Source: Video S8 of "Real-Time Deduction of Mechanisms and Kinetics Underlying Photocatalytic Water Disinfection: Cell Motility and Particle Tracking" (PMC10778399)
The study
The authors expose E. coli in water to titanium dioxide nanowires and UV-A light, and use microscopy with particle tracking to measure cell motility alongside viability. Controls omit the UV-A light, the nanowires, or both.

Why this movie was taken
It is the "after" recording of the negative control, with neither UV-A nor nanowires; treatments lasted 60 min, and a "before" movie is its pair. Wild-type AW405 cells (a K-12 derivative), washed and suspended in purified deionised water at room temperature, are filmed by phase microscopy (10x phase objective, CCD camera). Single grey panel, no fluorescent marker; the paper does not identify individual objects in this field. It is unsure whether this was filmed in the culture dish or in a tunnel slide. Scale bar 10 µm; 150 frames, frame interval not given, no printed clock. In the analysis, cells averaging below 6 µm/s were counted as non-motile.

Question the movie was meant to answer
How do the cells move after the control period without light or catalyst, and what share of them swim?

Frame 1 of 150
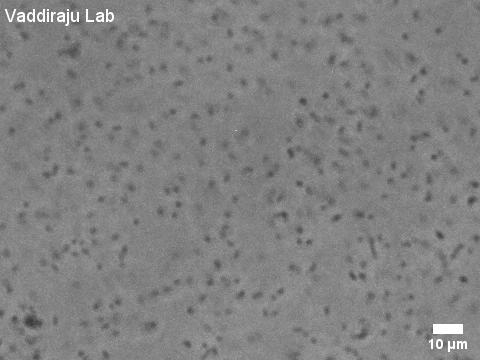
These are wild-type E. coli, rods that swim by rotating several helical flagella, which are far too thin to see here. In work on this species, protons flowing inward through the stators drive each motor; counterclockwise rotation bundles the filaments for a run of roughly 20 µm/s [PMC9973297 reports about 21 µm/s in untreated cells], and a switch to clockwise, set by CheY-P, breaks the bundle into a tumble. Swimming therefore reports on an energised, intact inner membrane, which is why it can reveal photocatalytic damage early. These cells met neither UV-A nor nanowires, so the movie tests what an hour in deionised water alone does: no carbon source, only internal reserves to sustain the proton gradient, and low osmolarity.

The population is dense and mostly dispersed, with nearly 300 separate bodies, most about 2 µm long, as expected for single cells. Sharp, dark cells lie among faint, blurred ones, so they occupy several depths in the fluid. A few bodies reach 5–7 µm; these could be undivided cells, cells end to end, or separate cells overlapping in projection. The two largest dark clumps lie at the same places in other fields of this study, so they are probably dirt in the light path, and their stillness says nothing about flow. Cells still look like intact phase-dark bodies, with no obvious mass lysis, but one frame cannot show which are swimming; that needs displacement between frames.

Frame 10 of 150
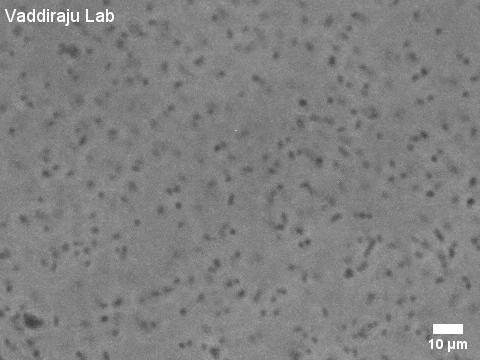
Two populations are already apart: most cells jiggle in place while a minority swims steadily. Of some 240 cells I could follow, about 44 (18%) travel more than 0.2 µm per frame, typically 0.4 and at most about 0.6, so several cover 5 µm in these nine frames along straight paths. Their neighbours move only a few tenths of a micrometre, so the contrast is not one of degree. The swimmers head in all directions and the still cells show no common drift, which rules out a current and leaves flagellar propulsion. Their motors therefore still have a proton gradient after an hour without food.

The long rod on the right keeps its length while its lower end sweeps about 40–45° one way around a nearly fixed upper end, so it is a real elongated cell or chain. That pole is probably stuck to the glass. Torque from its flagella could drive the swing, as in tethered cells; continued turning in the same direction would favour a motor over Brownian rotation.

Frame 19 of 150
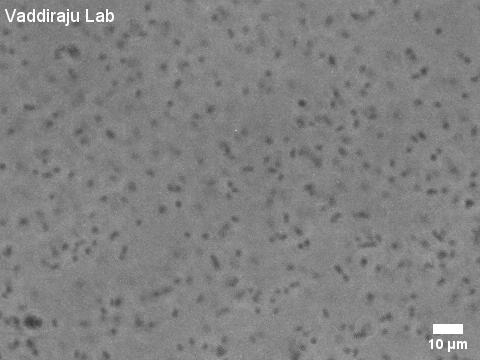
The swimmers keep running straight, and the still cells provide a rough clock. About 50 of 260 followed cells (19%) move faster than 0.2 µm per frame, the quickest covering 5 µm between frames 10 and 19, again in all directions. The bystanders' jiggle corresponds to a diffusion coefficient of only about 0.007 µm² per frame. Unpowered E. coli diffuse at roughly 0.2–0.4 µm²/s, less near glass, so the frames are probably 1/30 to 1/60 s apart. On that estimate a typical swimmer does about 12–25 µm/s, well above the 6 µm/s cutoff.

The long rod swings steadily through another 50°, from steep to nearly flat, with its upper pole almost fixed. Thermal rotation would turn a 6 µm rod only several degrees in so few frames, so torque from its own flagella is the better explanation.

Just below it, a compact dark image opens into a two-lobed one about 5 µm long. One part is a cell moving steadily away and the other a cell that stays, so two cells had overlapped in projection.

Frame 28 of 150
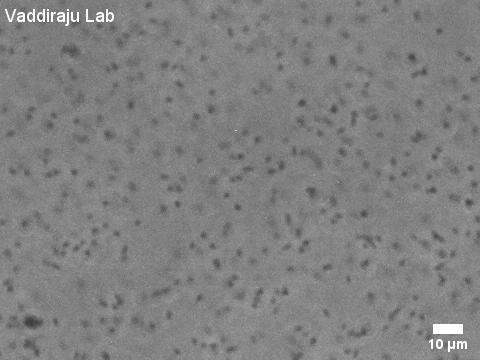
Swimmers still thread between cells that only jiggle. About 46 of 260 followed cells travel faster than 0.2 µm per frame, and the quickest cover over 5 µm in nine frames. One below the centre climbs 4 µm past nearly motionless neighbours; to its lower right another descends about 5 µm. Such opposite headings among near neighbours fit independent propellers, not a current.

The paths are mostly straight, so flagellar bundles are holding together. One cell below and right of centre, which had just run leftward, starts to swing its heading as the interval closes; this could be the beginning of a tumble.

The long rod turns past flat by almost 50°, in the same direction as before and without a pause, although crowded neighbours blur its pivot. It has now turned about 140° one way, far beyond what thermal rotation should give a body this long. A cell held to glass by one flagellum or pole while its motors run would behave like this.

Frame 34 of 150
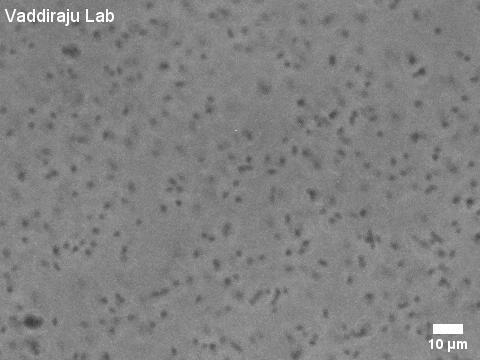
About one followed cell in five swims, 50 of 269 moving faster than 0.2 µm per frame. Two near the centre move about 2.5–3 µm each in these six frames, one of them climbing toward a still neighbour that lies on its path. The cell below and right of centre completes a change of heading of roughly 55° and moves off on its new line. That is the kind of reorientation a tumble makes, but it is unusual here: most swimmers hold their course. In quiescent fluid near a surface, AW405 tumbles only about every two seconds [PMC5082759], and these frames probably span a fifth of a second or less, so rarity is expected.

The long rod turns by roughly another 40° until it stands nearly upright, still in the same direction. Its unbroken turn reaches half a revolution, although overlapping neighbours make a dark cross there and hide the true length. Thermal rotation would not keep one direction so evenly, so a working motor is now likely.

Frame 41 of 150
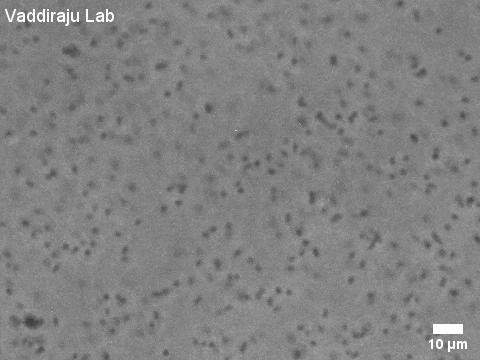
Swimming continues at an unchanged pace: about 54 of 263 followed cells exceed 0.2 µm per frame, and their headings still cover all directions. Below the centre one swimmer descends about 4 µm along a straight path while close neighbours hardly shift. Near the centre the climbing cell moves another 3 µm or so and comes alongside the still neighbour it had been approaching, so the two now look like one two-lobed body. Many pairs here form this way: a swimmer passes over or under a stationary cell and their images overlap. Apparent long rods that break up within a few frames fit the same explanation, since growth and division are far slower.

The long rod turns smoothly by about another 40°, through upright to the other diagonal, without reversal. Its turn since the start is now about 220°, more than half a revolution in one direction, as a motor working against a stuck pole would give.

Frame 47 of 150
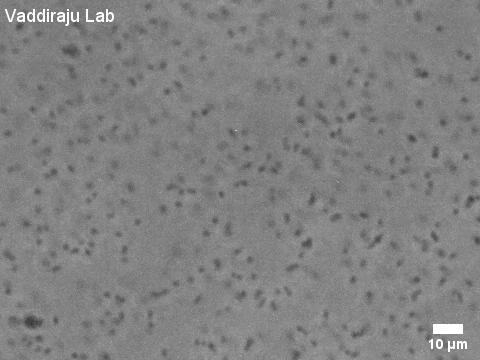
Swimmers pass still cells and keep their course. Left of the dense group near the centre, the climbing cell slides past its stationary neighbour, so their shared two-lobed image seems to swing from steep to flatter; one cell is travelling at nearly half a micrometre per frame and the other stays. The passage leaves neither attached to the other, so they probably lie at slightly different depths. About 50 of 267 followed cells move faster than 0.2 µm per frame, and a few reach 0.6–0.7. At 30–60 frames per second that is some 20–40 µm/s, at or above the usual speed of this species, so the true rate is probably toward the lower end.

The long rod turns only another 15° as its overlapping neighbour moves clear, revealing one straight body about 6 µm long. The slowing suggests that its contact is catching or that its motor output has dropped; the turn still has the same direction as before.

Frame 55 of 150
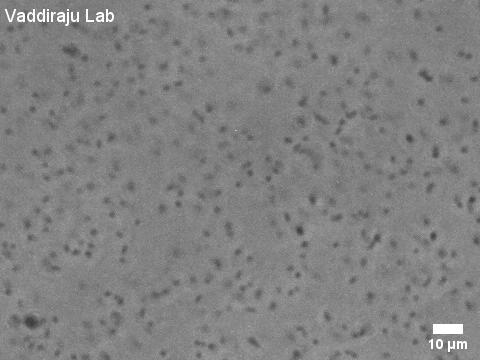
The climbing swimmer now leaves its neighbour behind: the two-lobed image left of the central dense group opens steadily, one cell continuing on its straight line while the other stays. Meeting a stationary cell did not stop or turn it, which argues against firm contact. About 50 of 271 followed cells exceed 0.2 µm per frame, and the fastest cover 4–5 µm in these eight frames. Left of centre two swimmers travel in nearly opposite directions within a few micrometres of each other, as independent cells can and one current cannot.

The long rod reaches the end of its one-way turn at about frame 51, roughly 240° after the start, then begins to rotate slowly back. A stop followed by reversal is what a tethered cell shows when CheY-P switches its motors from one sense to the other, though recoil of a strained attachment could also begin this way.

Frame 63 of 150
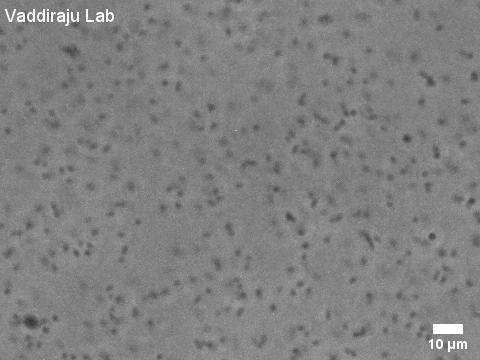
The long rod reverses. It swings back through upright to the opposite diagonal by about 70°, at close to 9° per frame, faster than any of its earlier turning. Thermal rotation of a 6 µm body is far slower, so this needs torque or the release of a strained attachment. A switch of motor direction by CheY-P explains it well, since tethered E. coli alternate between the two senses. A faint neighbour crosses the rod mid-turn, so the exact path is less certain there.

The swimmers are unaffected: about 49 of 270 followed cells run faster than 0.2 µm per frame, up to 0.67, on all headings. The climber near the centre adds another 3–4 µm. Below the centre a swimmer descends more than 4 µm on a straight line. Most cells still only jiggle, and none of the bystanders I checked begins to run; where one appears to, a swimmer has passed over it.

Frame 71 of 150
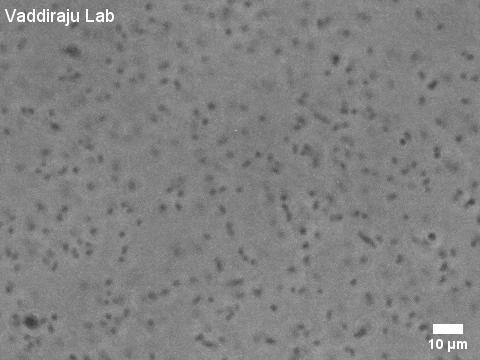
The two populations stay distinct: about 49 of 262 followed cells swim, at a median near 0.4 µm per frame, and the rest hold their places. One swimmer right of centre, which moves straight down the field, covers almost 5 µm in eight frames, and another near the upper middle covers about 4.5 µm on a different heading. Diffusion carries the bystanders only about half a micrometre in the same time, so these are runs, not lucky random steps.

A small dark image that lengthens and pales, or two lobes that merge, need not be a rod tipping. With swimmers constantly passing over still cells, overlap accounts for many of these changes, and growth or shrinkage for none.

The long rod continues its reversed turn by about 25°, most of it before frame 69, then holds. The reversal totals about 105° since frame 51. A pause after a reversal fits a motor held back by a catching contact.

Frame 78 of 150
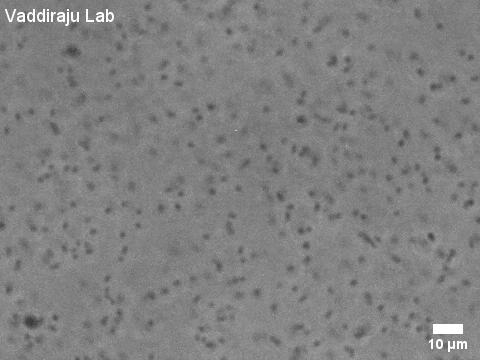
Swimmers keep crossing the field while the long rod rests. About 39 of 262 followed cells (15%) move faster than 0.2 µm per frame. Near the centre, a dark swimmer climbs about 4 µm in seven frames while a second one close by descends, and the two pass within a few micrometres. Their overlap with still cells makes and breaks several pairs below the centre. Cells separate again within a few frames, so these meetings do not amount to adhesion.

No swimmer I followed in this interval makes an abrupt turn of the size a tumble would give near the centre; they run as if their bundles stay closed. These seven frames probably last only a few tenths of a second, shorter than a typical run.

The long rod shifts by less than 10°, back toward its original sense. Its quiet spell shows how little such a long body turns when it is not being driven.

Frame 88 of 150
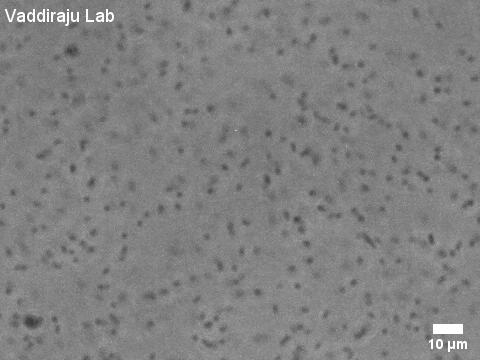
Sustained runs are plain in this longer interval. Below the centre the dark climbing swimmer covers 7 µm along a nearly straight path, about 0.7 µm per frame, and a cell right of centre covers 6.5 µm on a roughly opposite heading. A bystander diffuses well under a micrometre in the same ten frames. About 43 of 262 followed cells exceed 0.2 µm per frame, and their headings taken together show no preferred direction, so a gentle current is not carrying them even where a few neighbours happen to travel alike.

Several swimmers also slide past stationary cells and leave them on nearly the same heading, as cells at slightly different depths would.

The long rod holds its angle to within a few degrees. Since swimmers pass nearby without turning it, their stirring is too weak to have produced its large swings, which leaves its own motors as the likelier source.

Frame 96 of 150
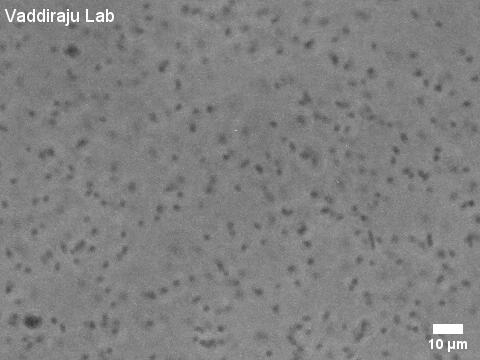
The long rod restarts, turning about 30° from the diagonal to nearly upright, fairly steadily, in the same direction as its first long turn. Pausing and then resuming suggests a motor working against a contact that catches and lets go, or motors that change sense. Its upper end now moves farther than its lower, so the contact has probably shifted or holds the cell only loosely.

Near the centre the dark climbing swimmer continues its straight run by another 4.5 µm, while a cell below it descends just over 4 µm on a nearly opposite heading. About 53 of 264 followed cells (20%) swim, and the quickest covers almost 6 µm in eight frames. At 30–60 frames per second, speeds of 0.5–0.7 µm per frame mean roughly 15–40 µm/s, far above the motility cutoff. The lower end is the more plausible, given the usual speed of this species.

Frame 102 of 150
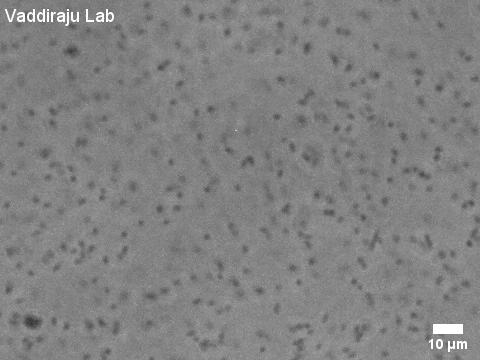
The long rod swings another 35° or so, through upright to the other diagonal, continuing its recent turn although a faint overlapping cell forms a cross with it. A slender rod nearby holds its angle to within about 10° over the same frames. Neighbouring rods that behave so differently are not being turned by one rotating flow, and the long rod's steady pace, about 6° per frame, is hard to reconcile with thermal rotation.

The swimmers carry on: about 51 of 276 followed cells exceed 0.2 µm per frame. Near the centre the dark climbing swimmer moves over 4 µm in six frames, its straight run now more than 15 µm long since frame 78. It comes up to a nearly still neighbour so that the two form an inverted V, which looks like contact but lasts only the final frames. Far to the left another swimmer descends more than 4 µm, almost straight.

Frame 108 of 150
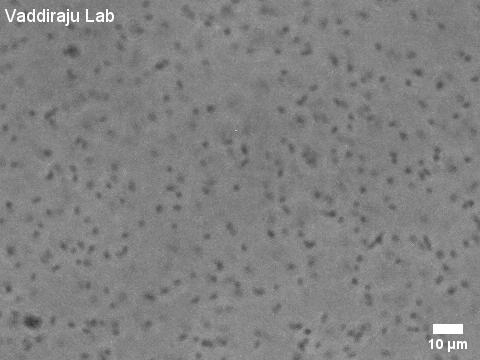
The dark climbing swimmer near the centre leaves the inverted V behind it: it moves about 3.7 µm onward while the other cell hardly shifts. As before, meeting a still cell neither stopped it nor turned it much, so the V was probably overlap at different depths and not adhesion. It is one of about 52 swimmers among 273 followed cells, still near 0.4 µm per frame in the middle of the range and up to 0.6. They show no common heading.

The long rod keeps turning, another 20° or so from steep toward the diagonal, in the direction it has taken since frame 88, for roughly 85° in all. The slender rod beside it holds its angle, which again argues that each cell's orientation is set by its own attachment and motors.

The rest of the population jiggles in place. These cells could be stuck, unpowered, or have broken flagella; their motion does not separate these.

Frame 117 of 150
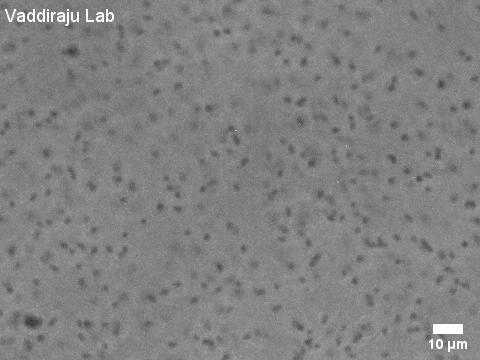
The long rod rotates another 50° or so in the same direction, passing from the diagonal to flat, slowing a little toward the end but not stopping. A faint neighbour blurs its left end there. Its turn since frame 88 now totals about 130°, which thermal rotation should not give so steadily; a motor working against a sticky contact should.

Near the centre the dark climbing swimmer runs on by more than 4 µm while the cell it passed stays. A second swimmer, above and left of centre, descends on a nearly opposite heading and also covers about 4–5 µm. Right of centre another covers more than 6 µm. In all, about 46 of 263 followed cells (17%) swim. Each has kept its line through many encounters with still cells, so these runs are long: the best-followed cells have by now travelled some 50 µm or more since the movie began.

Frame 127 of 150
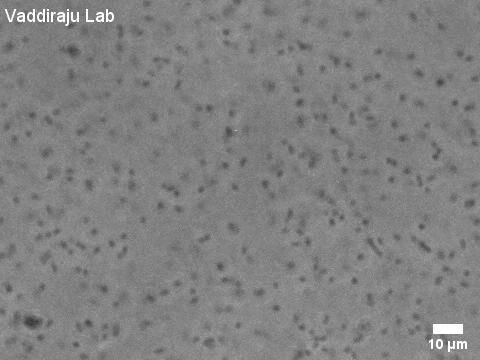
The long rod carries its turn through flat and on to a steep diagonal, another 50° in the same direction with no real pause. Since frame 88 it has turned about 180° one way, its second half-revolution in this sense. That persistence makes a working motor much more likely than chance.

Two swimmers near the centre run on opposite courses: the dark one climbs about 4 µm, and the one that descends from the upper left covers about 5 µm. To their right a third covers 5–6 µm on yet another heading. About 45 of 261 followed cells exceed 0.2 µm per frame. Within ten frames a bystander wanders only about half a micrometre, so these swimmers cannot be diffusing. At 30–60 frames per second the cutoff of 6 µm/s corresponds to 0.1–0.2 µm per frame, and the median swimmer is at least twice that.

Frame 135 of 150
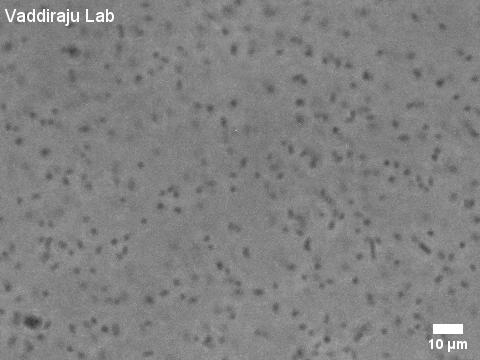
Swimming goes on at the same pace. About 44 of 266 followed cells exceed 0.2 µm per frame, the quickest covering 5 µm in eight frames down the left side. Near the centre the cell that descends from the upper left moves another 4 µm while the still cells beside it keep their places, and the dark climber passes the other way, adding about 3.5 µm. Images that merge into two lobes or one dark spot are again swimmers crossing neighbours.

The long rod turns gradually by another 30°, from the diagonal to nearly upright, while the slender rod beside it holds its angle. Its lower end moves about twice as far as its upper, so the loose contact is probably nearer the upper pole again. In comparable work, cells stuck to glass and rotating were counted as motile, because their own flagella turn the body [PMC9973297]; this rod probably belongs with them.

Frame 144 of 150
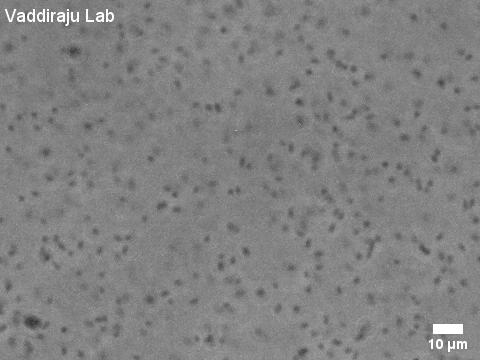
The swimmers keep their lines. Left of centre the dark climber rises more than 5 µm along an almost straight path and reaches a nearly still neighbour; below it, the descending swimmer moves more than 5 µm the opposite way. Each has held its general heading for dozens of frames, and both run at nearly 0.6 µm per frame. About 38 of 268 followed cells (14%) exceed 0.2 µm per frame, slightly fewer than before. A few seconds at most have passed, so this is more likely cells leaving the focal layer, or chance, than a loss of energy.

The long rod turns about 25–30° more, through upright to the other diagonal, though a cell touching its upper end hides the contact. Its turn since frame 88 is about 240°, as long as its first one-way turn. Two such turns in one sense with a reversal between them fit a motor that switches direction.

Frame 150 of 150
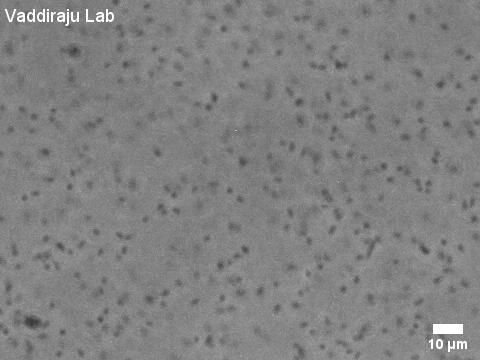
The cells end as they began, a swimming minority among many that hold their places. About 34 of 263 followed cells still exceed 0.2 µm per frame, at a median of 0.4; below the centre one covers 3.5 µm in six frames, passing into line with still neighbours, and high up another covers about 3.5 µm. The long rod holds its angle, pausing again.

Across the movie more than 50 cells moved over 20 µm from where they were first seen, and about ten over 50 µm; the longest run covers nearly 75 µm, almost straight. Abrupt turns are few. These cells still have working motors and a proton gradient after an hour in deionised water without light or catalyst, and their bodies stay intact. The still majority is not explained by this movie: it includes stuck cells, cells out of the swimmers' depth and perhaps cells that have lost flagella or energy. Whether the hour caused any of that needs the paired "before" movie.

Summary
*E. coli* swims when inward proton flow turns its flagellar motors, so directed travel reports an energised inner membrane. Here the cells had spent an hour in deionised water without nanowires or UV-A. Times are frame numbers, since the interval is not given.

From frame 1 to 150 two populations share the field. Most cells jiggle in place, with no common drift. A minority, 13–21% of those followed in any interval, runs in nearly straight lines at about 0.4 µm per frame, up to about 0.7, on all headings, so no current carries them. More than 50 cells moved over 20 µm and about ten over 50 µm; the longest run covers nearly 75 µm. One dark swimmer climbs 44 µm past the centre between frames 70 and 150. Pairs that meet, merge and separate within a few frames are mostly swimmers passing still cells. One 6 µm rod turned about 240° one way by frame 51, turned back about 105° by 71, paused, then turned about 240° in its first direction between 88 and 144. Bodies stay intact, with no obvious mass lysis.

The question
Largely yes. After the control period a clear minority swims, in long straight runs. Counting cells that average more than 0.2 µm per frame gives about 16% of the followed cell time (12–20% by resampling). The absolute speed depends on the frame interval. The still cells' diffusion, about 0.007 µm² per frame, suggests 30–60 frames per second if they diffuse at 0.2–0.4 µm²/s. The median swimmer would then do roughly 13–25 µm/s, and the 6 µm/s cutoff would lie at 0.1–0.2 µm per frame, giving a swimming share of about 16–20%. Rotating stuck cells would add a little. In the paired "before" movie, taken from file order, the same count gives about 23% (17–28%), with fewer cells in view and similar long runs. The ranges overlap, the two differ in cell density and focus, and neither states its frame rate, so they show no large loss of swimming from the hour in water alone.

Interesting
The long rod turns, pauses, reverses and resumes near one place. By my estimate thermal rotation would turn it only about 15° in the time it took for its first 240°. I am fairly confident that its own motors drive it against a sticky contact, and less sure that the reversal was a motor switch. Adding a proton uncoupler should stop it; a cell lacking CheY should not reverse.

Most cells stay fixed beside swimmers throughout, and none I checked changed from one state to the other. They may be stuck to glass, stripped of flagella by washing, or de-energised; I am confident of the contrast, not of its cause. A membrane-potential dye with flagellar staining would separate these.

Swimmers turn abruptly only rarely. A movie of a few seconds may be too short, since AW405 tumbles about every two seconds near a surface in still fluid [PMC5082759]. Their paths also bend slightly, more often one way than the other (84 of 127). In other work *E. coli* circles clockwise near a solid surface [PMC4438609], so some may be swimming close to glass. Longer recordings at known depth and rate would test both.

